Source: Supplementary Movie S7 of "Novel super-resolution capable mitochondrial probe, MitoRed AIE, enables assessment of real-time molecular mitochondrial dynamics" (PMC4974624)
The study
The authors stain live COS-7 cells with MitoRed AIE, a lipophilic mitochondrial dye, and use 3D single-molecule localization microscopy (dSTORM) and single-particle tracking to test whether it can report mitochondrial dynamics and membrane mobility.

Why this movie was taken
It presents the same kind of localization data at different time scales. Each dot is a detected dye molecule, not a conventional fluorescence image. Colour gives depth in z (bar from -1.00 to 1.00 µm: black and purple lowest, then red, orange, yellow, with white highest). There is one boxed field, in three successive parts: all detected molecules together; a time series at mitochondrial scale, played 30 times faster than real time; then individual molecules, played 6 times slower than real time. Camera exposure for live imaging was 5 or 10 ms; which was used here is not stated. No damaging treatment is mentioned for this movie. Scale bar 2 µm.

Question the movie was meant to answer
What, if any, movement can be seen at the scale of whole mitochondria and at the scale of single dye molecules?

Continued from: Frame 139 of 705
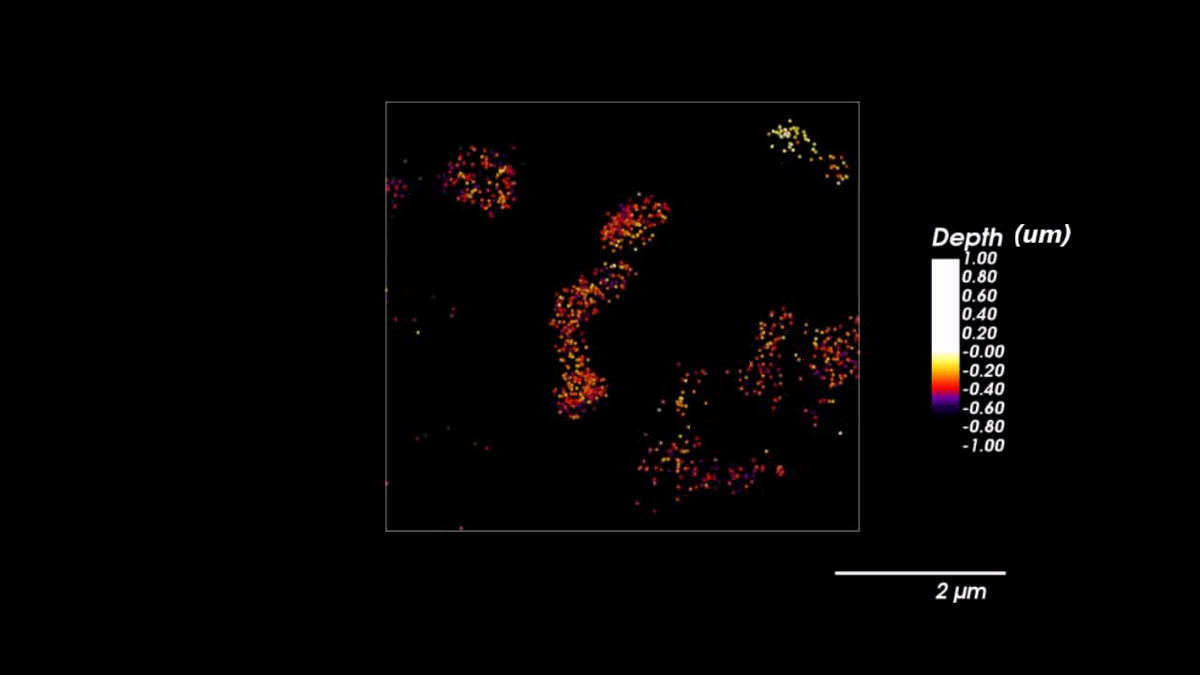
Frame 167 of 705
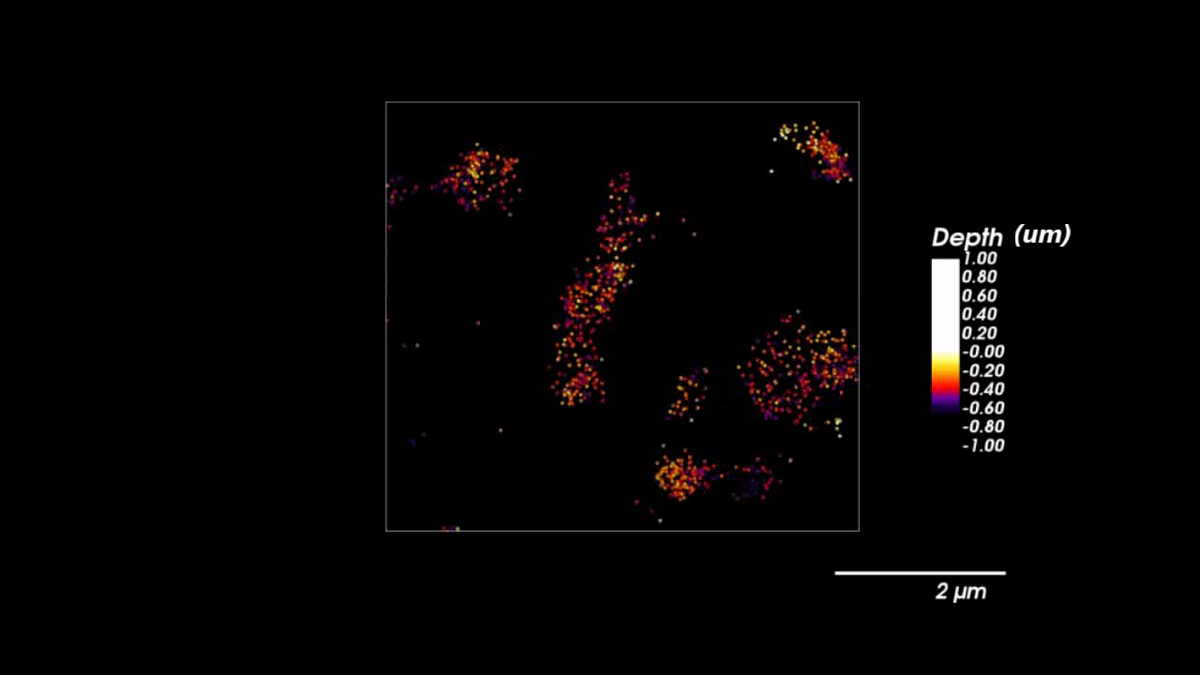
The long tubule has not divided: its gap fills at once, and the upper piece stays joined through later slices, so the possible fission site I noted was a transient neck or missed membrane. The tubule then straightens as its S-bend relaxes, while its blunt upper end tapers into a thin tip reaching about 0.3 µm farther up, probably drawn out by a motor or other attachment.

The right-hand mitochondrion was not split either. Its lower rim returns, the ring persists over several slices, and finally dye fills the hole. The ring may have closed, or membrane over the hole is now being sampled.

The hook's upper column first refills, then dye concentrates at its corner into a shallow ball about 0.5 µm across, leaving a 0.4 µm gap above. Membrane may be gathering there again; fission is possible but unproven.

The upper-right mitochondrion now slopes, its outer end several tenths of a micrometre deeper, so it is tilting or a deeper part has moved in.

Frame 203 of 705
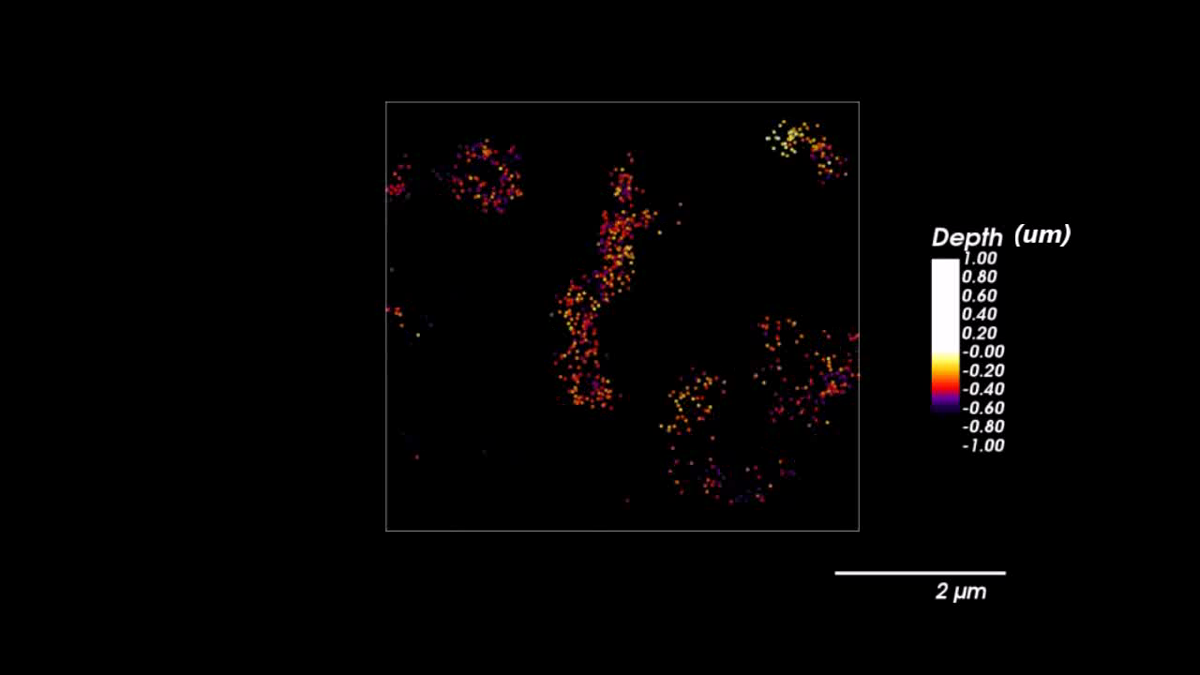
The hook-shaped mitochondrion is spreading its shallow corner ball back along the deeper arm. The ball first lengthens toward the arm, then flattens into it, and a sparse trail of dye spans the 0.4 µm gap to the upper column for two successive slices. That argues against completed fission at this gap. By the end the column has broadened to about 0.6 µm while the corner and arm are sparse, so membrane may have shifted upward, although fewer detections in the arm could exaggerate this.

The long tubule stays continuous while flexing between nearly straight and a shallow S, probably pushed by the cytoskeleton while its ends stay roughly held. A small side spur recurs near its upper end, suggesting a short membrane protrusion rather than stray dye.

The right-hand mitochondrion's hole reopens, partly fills, then gives way to a sparse, broken outline, so my suggestion of ring closure is not supported. The upper-left one also looks hollow at the end, but only in this slice.

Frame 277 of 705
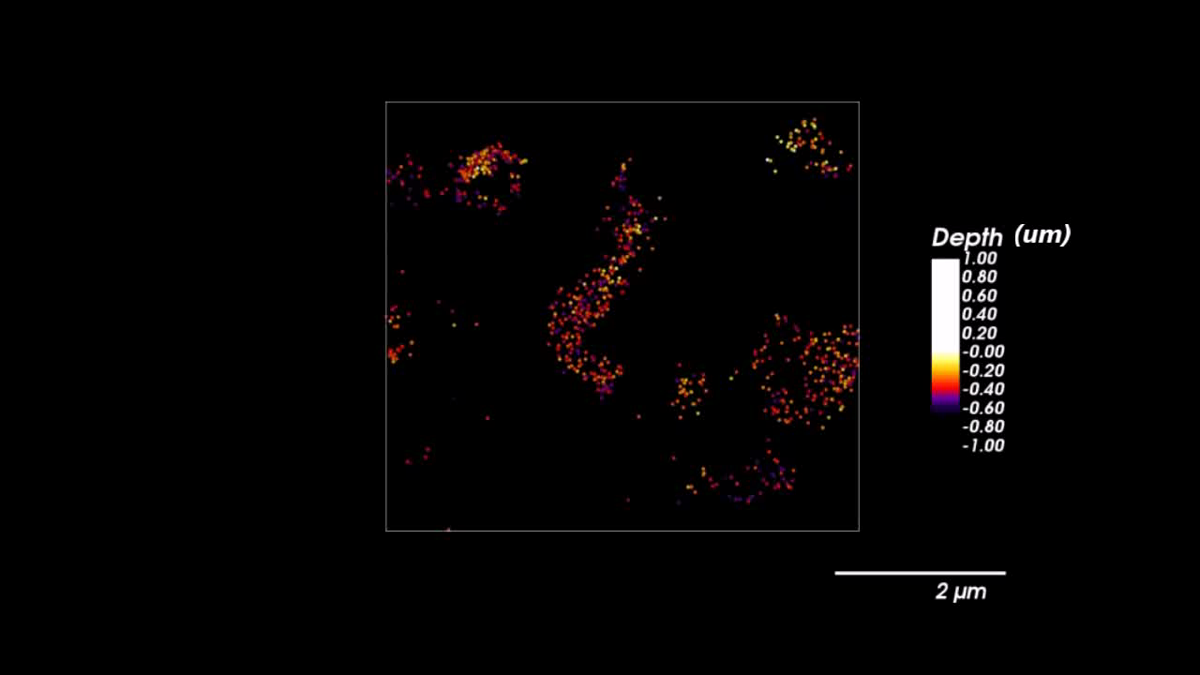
The long tubule is curling without dividing. Its middle bows away from the hook-shaped mitochondrion while its lower end turns toward it, making a smooth J, and its upper end thins to a sparse tip. Compression or cytoskeletal pushing between partly anchored ends could bend it this way.

The hook's corner becomes dye-rich again. A tight bead about 0.25 µm across then appears below the upper column, with a sparse trail to the deeper arm. This could be membrane bunching within a thin connection, but it lasts one slice, so a detection burst is equally possible. Afterward the column is a small cluster, 0.5–0.6 µm from the arm. Since this gap has been bridged before, fission remains unproven.

The right-hand mitochondrion passes from a cup to a broad, partly hollow outline. The upper-left one's hollow recurs beneath a dense, shallower cap, so it was not confined to one slice. Both could be curled or cup-shaped.

The last stretch repeats the same detections, so its stillness says nothing about motion.

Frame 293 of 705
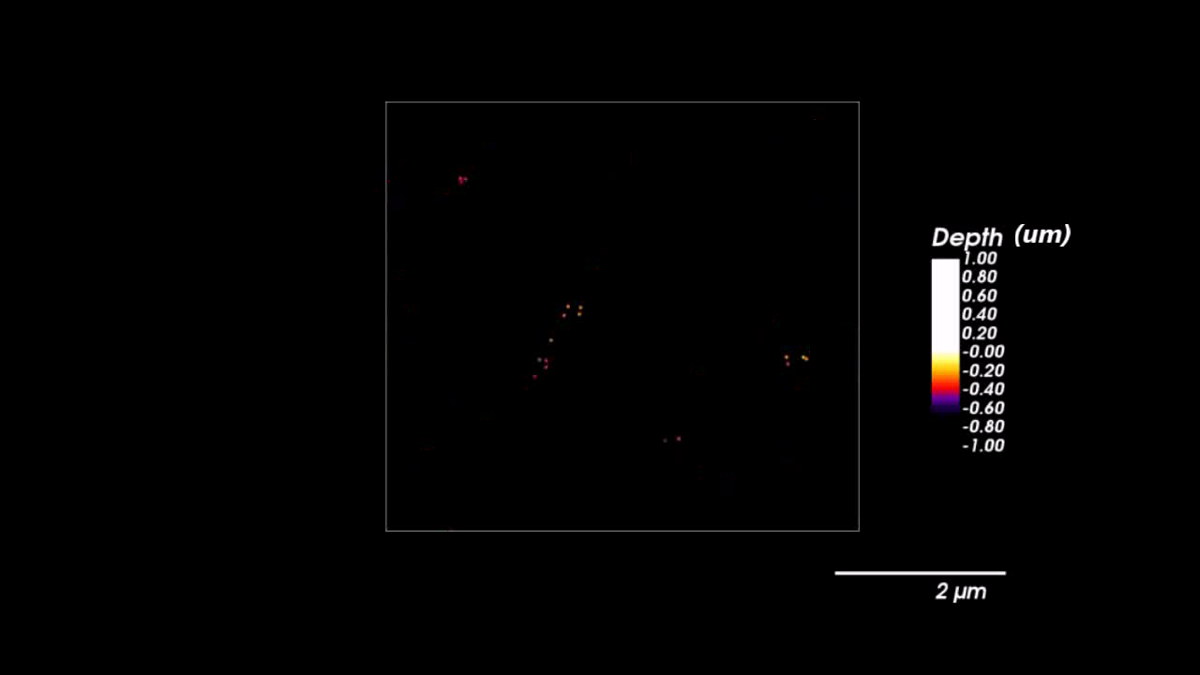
Individual MitoRed AIE molecules now stand in for whole mitochondria. The display has changed from the 30-fold speeded series to the slowed one, so each view gathers only about a dozen detections, and the near-disappearance of the organelles is not dye loss or mitochondrial breakdown. In this kind of imaging, most dye is dark at any instant and a few molecules emit briefly.

The detections still fall on or near the mitochondria. Several line up over about 1 µm along the lower part of the long tubule, with the lower ones deeper, and others mark the right-hand, upper-left and hook-shaped organelles. The line runs straight past the J-shaped bend just seen, so this clip probably samples another moment in the recording rather than sudden straightening.

Some dots sit only 0.1–0.2 µm apart. They could be one molecule diffusing within membrane, repeated localizations of one molecule, or separate molecules; no individual path can be followed yet.

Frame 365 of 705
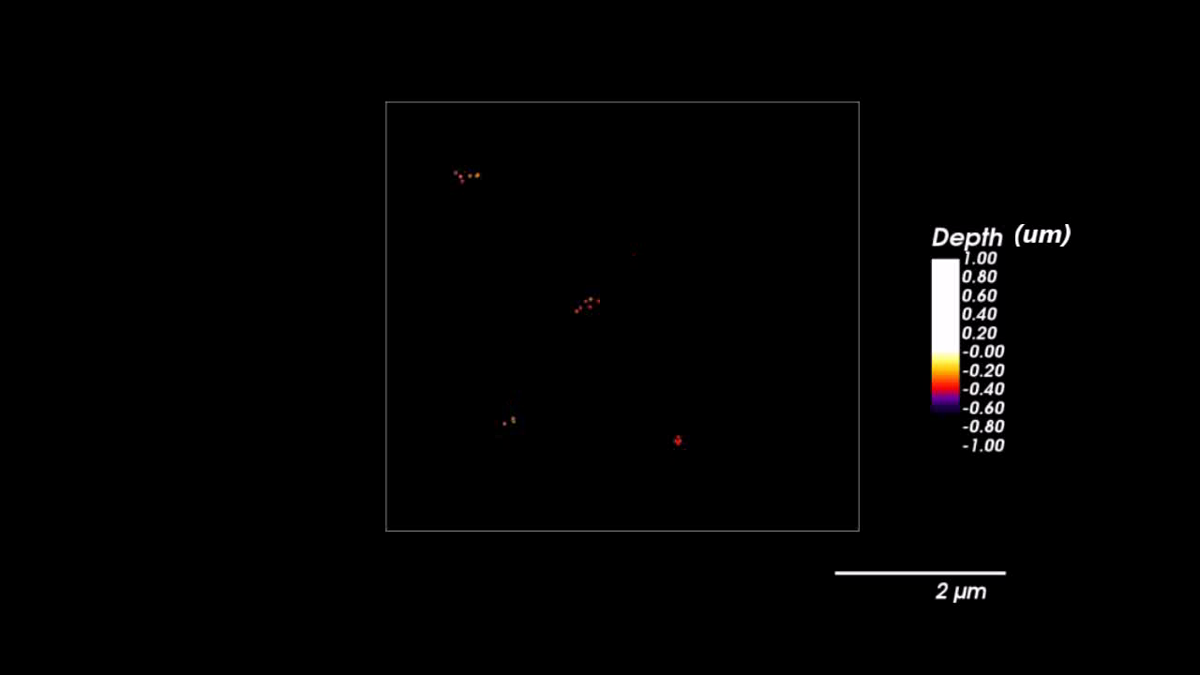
Dye molecules in the mitochondria are turning over: after a brief unchanged stretch, each view shows a largely new set, as expected if a molecule emits for a few camera exposures and then darkens, bleaches or leaves the membrane. The organelles hardly move on this timescale, since successive detections in the long tubule keep falling along the same oblique line, now traced over about 2.7 µm, most of the tubule's length. That is expected from the playback rates given: this stretch covers less than a tenth of the time between two steps of the earlier series.

The groups differ in spread. In the hook-shaped mitochondrion, several detections extend over about 0.3 µm in one view and then pile up within about 0.1 µm in the next, so the tight pile alone does not show an immobile molecule; it could be a molecule that slows or is briefly confined, or a different one. In the long tubule, six or seven form a short chain about 0.3 µm long, roughly along its axis, and in the upper-left mitochondrion a similar-sized group spreads across depths differing by about 0.2 µm. Lateral diffusion along curved membrane could produce such chains, but so could several neighbouring molecules. Without the order of detections, mobility is suggested rather than shown.

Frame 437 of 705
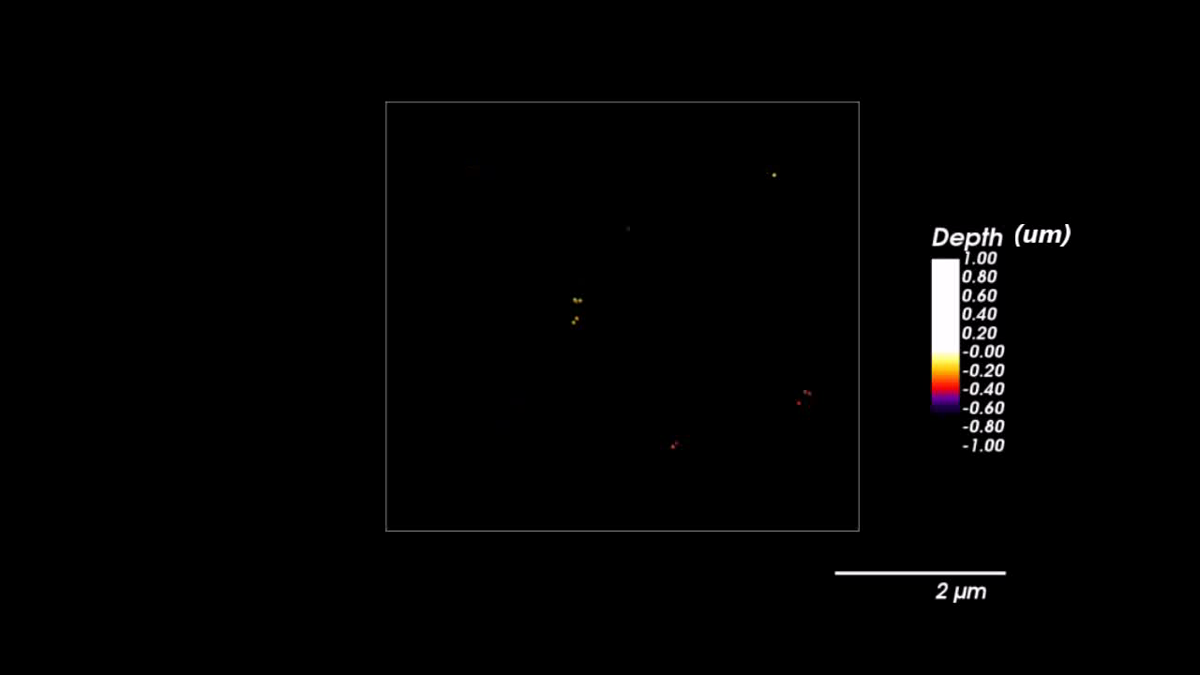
MitoRed AIE molecules in the long tubule are probably diffusing along its membrane, and this is the first stretch where successive positions hint at paths. A group near the middle moves about 0.4 µm toward the lower end over several views, varying between a loose chain and a cluster only about 0.1 µm across. Over overlapping views, a second group nearer the lower end moves about 0.7 µm the other way, toward the middle, so the two approach each other and then cannot be told apart. Higher up, a lone detection steps about 0.1 µm and then 0.4 µm toward the lower end. Opposite shifts at the same time within one still tubule cannot come from the organelle sliding, and they suit independent random walks better than directed transport, but new molecules lighting up nearby could give the same sequence. Detections later reappear near the middle, first as a chain and then as two close pairs.

The line of detections in the tubule keeps its overall course, so the organelle itself hardly moves.

In the hook-shaped mitochondrion, detections scatter over about 0.25 µm and differ in depth. The upper-left mitochondrion emits in nearly every view within about 0.4 µm, then goes almost dark, as bleaching, blinking off or dye exit would produce.

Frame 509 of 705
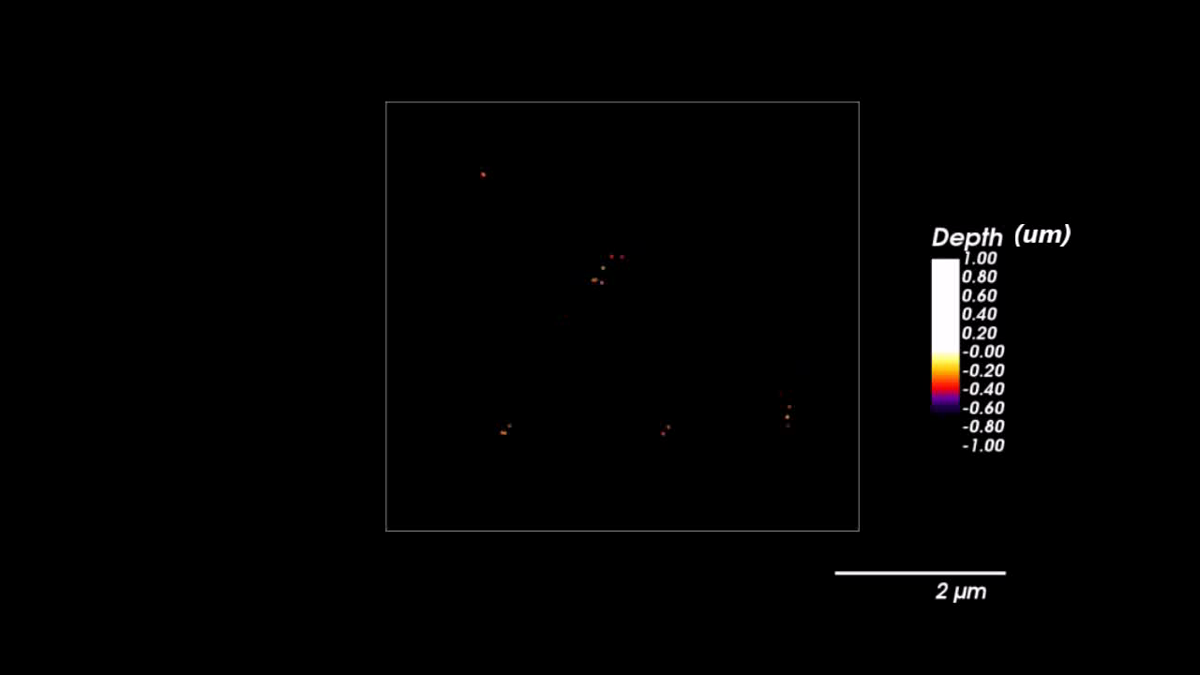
MitoRed AIE molecules keep emitting in the middle of the long tubule, and the group there moves both ways within this stretch. It shifts about 0.4 µm toward the upper end, with one view interrupting, then returns by a similar distance over the next few views; detections afterwards appear mainly 0.5 µm or more farther up, next to another group already emitting there, so this last jump is probably other molecules. Such reversals fit a random walk in the membrane better than transport. The group alternates between knots about 0.15 µm across and looser spreads. One spread reaches about 0.4 µm across the tubule, close to its width, and one knot mixes depths differing by about 0.2 µm, so dye probably occupies both flanks and the top and bottom of the tube. Separate subgroups within a view suggest that several molecules contribute, so a single path remains unproven.

Near the tubule's lower end, detections recur within about 0.2 µm over at least four views, from a slow or confined molecule or from repeated emission by several. The upper-left mitochondrion lights up again, so its earlier darkness did not mean its dye was exhausted. The organelles show no clear displacement.

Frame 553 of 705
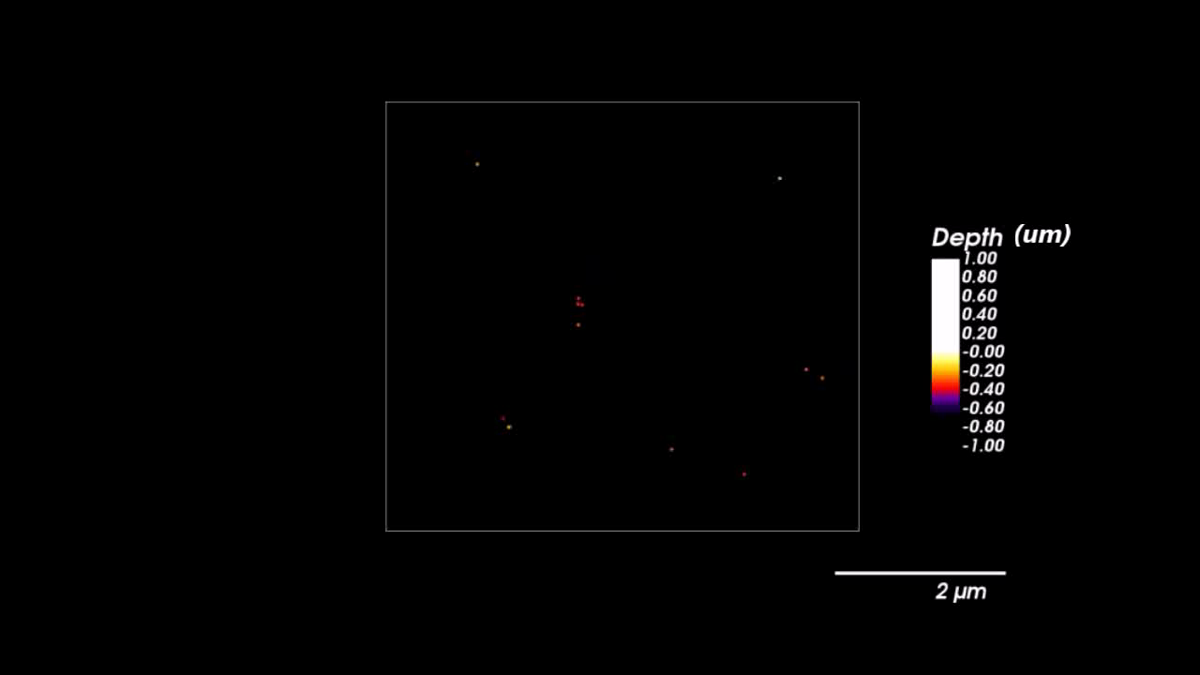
MitoRed AIE molecules in the long tubule's membrane again shift both ways, as expected if they diffuse at random rather than being carried. A chain about 0.6 µm long, lying along the axis, gives way to a compact group some 0.3–0.4 µm nearer the lower end, which stays within 0.1–0.2 µm for two or three more views. Detections then spread upward again into a second chain nearly 0.8 µm long. Next, two groups appear about 1 µm apart in one view, and the stretch ends with a single, deeper cluster between them. The split most simply means that at least two molecules are emitting, so the back-and-forth may partly be neighbours taking turns rather than one path.

In the right-hand mitochondrion, detections keep nearly the same centre over several views while their spread and depth change, then appear elsewhere in the organelle. A slow or locally confined molecule that bleached or went dark would do this, as would repeated emission from a few neighbours. The upper-left mitochondrion emits in most views, but sparsely by the end.

Detections still fall on the tubule's established line, so the organelle itself is effectively still.

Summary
Mitochondria in this COS-7 cell bend, shift and change shape, while MitoRed AIE molecules in their membranes emit briefly and fall dark. Frames 1–39 pool all detections, making the long tubule look 0.6–1.0 µm wide. The time series (about frames 41–265, 30 times faster than real time) shows a tubule about 0.4 µm wide that occupied several positions. It advances about 0.5 µm along its axis by frame 55, bends sideways by 79, kinks into an S by 139, straightens by 167 and curls into a J by 259. It also shortens slowly, from about 3.3 to 2.8 µm, and widens to about 0.5 µm. Motors, tethers or cytoskeletal pushing probably drive the motion. Its apparent breaks refill, so no division is established. The right-hand neighbour is ring-like from the first slices; part of its rim becomes dye-rich, and that domain passes to the hook-shaped mitochondrion (55–97). From frame 293 (slowed 6 times), sparse detections turn over along nearly stationary organelles until the picture freezes at about 673. They fall along the tubule, hook and ring as seen at 41–49, so this clip samples an early moment. The frames carry no clock, so absolute rates cannot be given; from the stated playback rates, the whole molecular clip lasts less than half of one step of the time series.

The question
The movie answers partly. At mitochondrial scale the answer is clear: the long tubule's ends relocate by up to 0.6 µm in one step and nearly 1 µm overall, while the upper-left mitochondrion stays within about 0.2 µm, so this is not field drift. Fission and fusion are not demonstrated, because gaps and bridges depend on which molecules were sampled. At molecular scale, detections turn over while the organelles stay still. Within each organelle, new detections fall within 0.2 µm of those in the preceding view more often than if the views were shuffled (tubule 19% against 12% of pairs; right-hand neighbour 38% against 17%), typically 0.05–0.2 µm away, and the excess largely fades within a few views. The same emitters therefore probably persist for a view or two and move or jitter by about 0.1 µm, which chance emission by neighbours does not explain. Groups in the tubule shift 0.4–0.7 µm in both directions, sometimes at once (401), fitting two-way diffusion. Without linked trajectories and localization precision, the diffusion rate cannot be measured, and short-range re-emission from one site is not excluded.

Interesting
First, a compact dye-rich domain is continuous with the right-hand neighbour at 55–73, joins the hook from 67, and is separated from the neighbour by about 0.3 µm at 79. This is the movie's best candidate for fusion followed by fission, a common pairing in other cells (PMC3359327). I am moderately confident in the change of partner, and not in fusion. Photoactivate a matrix protein in one organelle and test whether it spreads to the other.

Second, the neighbour's ring is present at 43 and recurs near the same place (97–133, 185), while the long tubule shortens and widens. Uncoupled mitochondria elsewhere shorten along their axis and look ring-shaped while being indented spheroids without a true hole (PMC5762872), and a ring becomes clear late in this paper's Movie S6 of light-induced fragmentation. Depolarization by dye and light is a guess here; the ring was present before most of the recorded exposure. Vary laser dose, measure membrane potential, and section the rings in 3D.

Third, the long tubule repeatedly narrows or gaps and then refills (59, 79, 139–167). These could be reversible constrictions or undersampling, since the gap at 139 is no wider than other sparse breaks. My confidence in real constriction is low. Image labelled Drp1 and ER with a dense matrix marker.

